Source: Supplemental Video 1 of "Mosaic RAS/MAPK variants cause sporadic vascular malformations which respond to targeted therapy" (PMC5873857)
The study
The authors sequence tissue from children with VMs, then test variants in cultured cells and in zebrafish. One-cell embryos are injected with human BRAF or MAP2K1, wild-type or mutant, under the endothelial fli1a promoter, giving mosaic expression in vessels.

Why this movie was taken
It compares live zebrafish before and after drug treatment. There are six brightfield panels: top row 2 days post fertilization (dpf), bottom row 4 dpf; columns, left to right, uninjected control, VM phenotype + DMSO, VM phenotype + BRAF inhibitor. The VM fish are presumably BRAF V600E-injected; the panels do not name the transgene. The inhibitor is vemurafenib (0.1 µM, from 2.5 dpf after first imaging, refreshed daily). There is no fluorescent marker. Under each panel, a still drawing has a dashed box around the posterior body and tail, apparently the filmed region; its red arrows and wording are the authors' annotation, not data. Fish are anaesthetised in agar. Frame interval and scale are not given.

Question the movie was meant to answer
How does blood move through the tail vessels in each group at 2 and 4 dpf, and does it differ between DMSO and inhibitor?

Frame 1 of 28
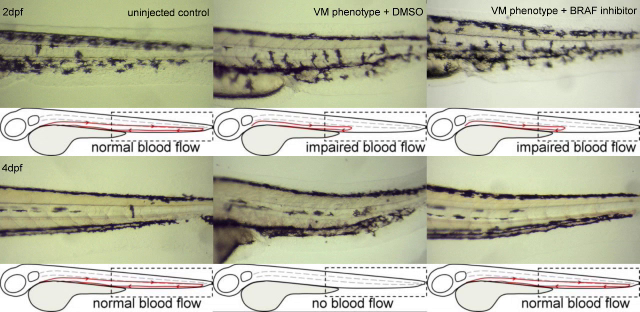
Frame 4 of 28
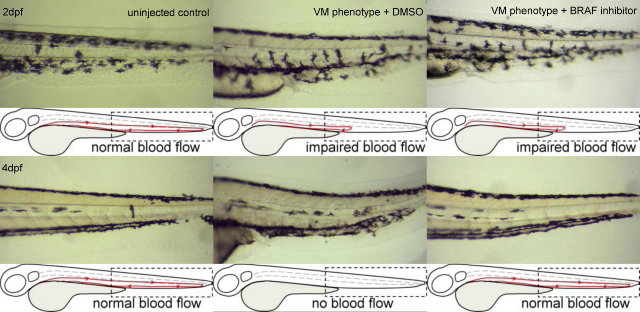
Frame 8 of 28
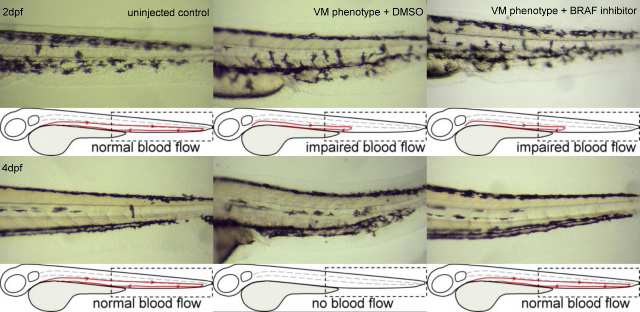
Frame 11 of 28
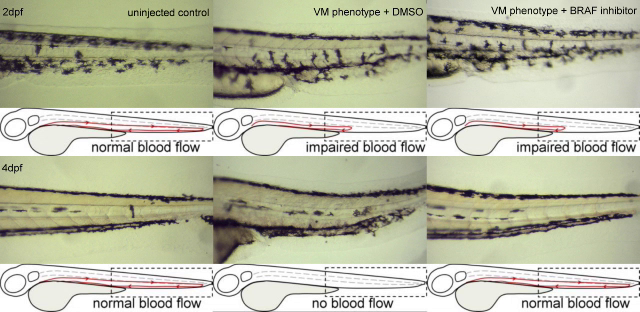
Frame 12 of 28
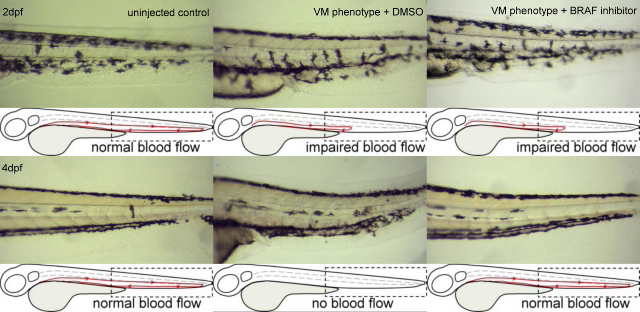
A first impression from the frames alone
Two different flow defects before any drug: a short lively loop and a slow long circuit. Seen: in the fish later given inhibitor, red cells move briskly to a ventral bend just behind the yolk extension and none is seen beyond it. In the fish later given DMSO, arterial cells advance only about a tenth as far per frame as in the control, red cells crowd the ventral plexus, and a thin slow stream persists in the distal tail. The authors' drawings give both fish the same early turn-back. Inference: the first fits a low-resistance bypass. The second fits high resistance, diversion farther forward or weak pumping. Mosaic inheritance of the transgene could produce both, and the starting type might affect whether a tail recovers or stalls.

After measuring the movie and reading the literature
Two untreated malformation fish circulate tail blood differently
Before any drug was given, blood in one zebrafish with a tail vessel malformation turned back early and left the rest of the tail still, while in another it moved slowly along most of the tail, although the authors' drawings show the same early turn-back in both.

What cannot be tested comes first: there is one fish per pattern, no other movie, no vessel or transgene marker, no heart in view, and no scale or frame interval. So the shunt, resistance and mosaic explanations stay open, as does any effect on drug response.

What is seen is a difference in reach. After registration and removal of drift and the flash at frame 25, moving cells in the fish later given inhibitor follow an artery, dive to a ventral knot just behind the yolk extension and occupy a return row. Beyond this the tail is nearly still. In the fish later given DMSO, movement continues along artery and ventral vessels almost as far back as in the control, with cells crowding the anterior plexus. Both patterns recur in two of two separate time halves. Simulated cells added to the still tail were recovered, though sparse or pigment-covered cells could be missed. The early turn-back drawn for the DMSO fish therefore does not fit its own film.

Speed is less secure. DMSO arterial cells advance 0.5 to 1.5 pixels per frame, against about 8 in the 2 dpf control and 4 to 5.5 at 4 dpf. 'A tenth' is inside that range. The inhibitor fish's artery gives 4 pixels per frame in one tight-row test (p=0.003) but fails in a wider band, in semblance and at longer lags; its return direction is not significant, and cells slow to about 1 in the knot. Distal directions in the DMSO fish are also weak, and the streak counter gave false drift in muscle. Frame rate may differ in the inhibitor panel.

The simplest reading is one lesion site, the plexus the paper names, with different plumbing: early artery-to-vein return in one fish, congestion in the other. The nearest paper I opened, on mosaic RIT1, shows long or focal artery-vein fusions in the tail; mosaic ccm2 loss gives a congested plexus. A blocked distal artery, a weak heart, deeper anaesthesia or a continuum remain viable. Figure 5, the text and Fig S1 report impeded flow and pooled blood, not this split. Randomisation and blind scoring argue against a systematic imbalance between groups.

Both appearances are known separately, so this is a new case of known kinds. A side note: the 'no blood flow' panel at 4 dpf shows tailward arterial creep, but its distal ventral signal also goes tailward, so slosh is possible. A red-cell and vessel reporter with tagged transgene and heart rate, in many siblings, would decide.

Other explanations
1. One continuum across mosaic fish (0.5). For: same lesion site and 1 fish each. Against: the longer-reaching fish has the slower artery, so one severity axis does not fit easily; but the inhibitor fish's speed is weakly supported.
2. Weak heart or deeper anaesthesia in the DMSO fish (0.35 for a main role). For: the vessels measured are slow throughout, and 4 dpf is near stasis. Against: local crowding at the plexus. Heart not in view; untested.
3. Different capture or playback rate as sole cause of the speed difference (0.2). For: interval not given; the inhibitor panel's noise correlation jumps between about 0.2 and 0.48, unlike the others. Against: the DMSO panel's noise matches other panels, so no stretching by duplicated frames is seen. Cannot explain reach. Magnification is also unknown: body span at x=100 is 31, 50 and 40 px in control, DMSO and inhibitor panels, a rough measure including pigment, so it may differ up to about 1.6-fold; this would make the DMSO fish relatively slower still, not faster.
4. Distal artery blocked or unformed in the inhibitor fish, ventral route a collateral (0.35).
5. Distal flow there hidden by pigment, defocus or sparse cells (0.15). Against: synthetic cells recovered.
6. Diversion farther forward in the DMSO fish, outside the field (0.2); untestable.

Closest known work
Nearest: PMC11564399 (opened). Mosaic endothelial RIT1 in zebrafish gives tail lesions at 2 dpf with aorta-caudal vein fusion, long or focal, called fast-flow shunts, reduced by trametinib. Same pathway, region, age and variable extent; differs in gene, and I found no slow longer-path counterpart in the passages read.
PMC8175082 (opened): mosaic ccm2 loss; dilated caudal plexus packed with red cells and sluggish flow, from intraluminal pillars. Resembles the DMSO fish; different gene and known cause.
PMC5873857 (source, opened): same model, flow defect pooled.
PMC11646853 (opened): review; KRAS zebrafish AVMs and MEK inhibition; no tail flow types.
Abstract only: PMC7653363 (slc39a5; red cells in the plexus with cardiac ischaemia), supporting the weak-heart rival; PMC10110397 (endoglin).
Left as new: only that both appearances occur, one fish each, in the same BRAF V600E video before treatment.

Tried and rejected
Raw temporal SD was dominated by drift and frame 25. Semblance and plain time-window correlation were biased to zero by static residue, so I claim nothing on pulsatility. Unregressed slow change in the inhibitor fish's distal tail followed pigment edges and mostly vanished after regression. Streak counting failed its muscle control (4 of 4 false headward streaks), so it is only supporting. My earlier single DMSO artery value of 0.5 px/frame was widened to 0.5-1.5 after longer-lag tests, and the earlier 'full circuit' wording was narrowed because the distal directions are weak. Searches for rasa1 and EPHB4 zebrafish papers gave no direct match.

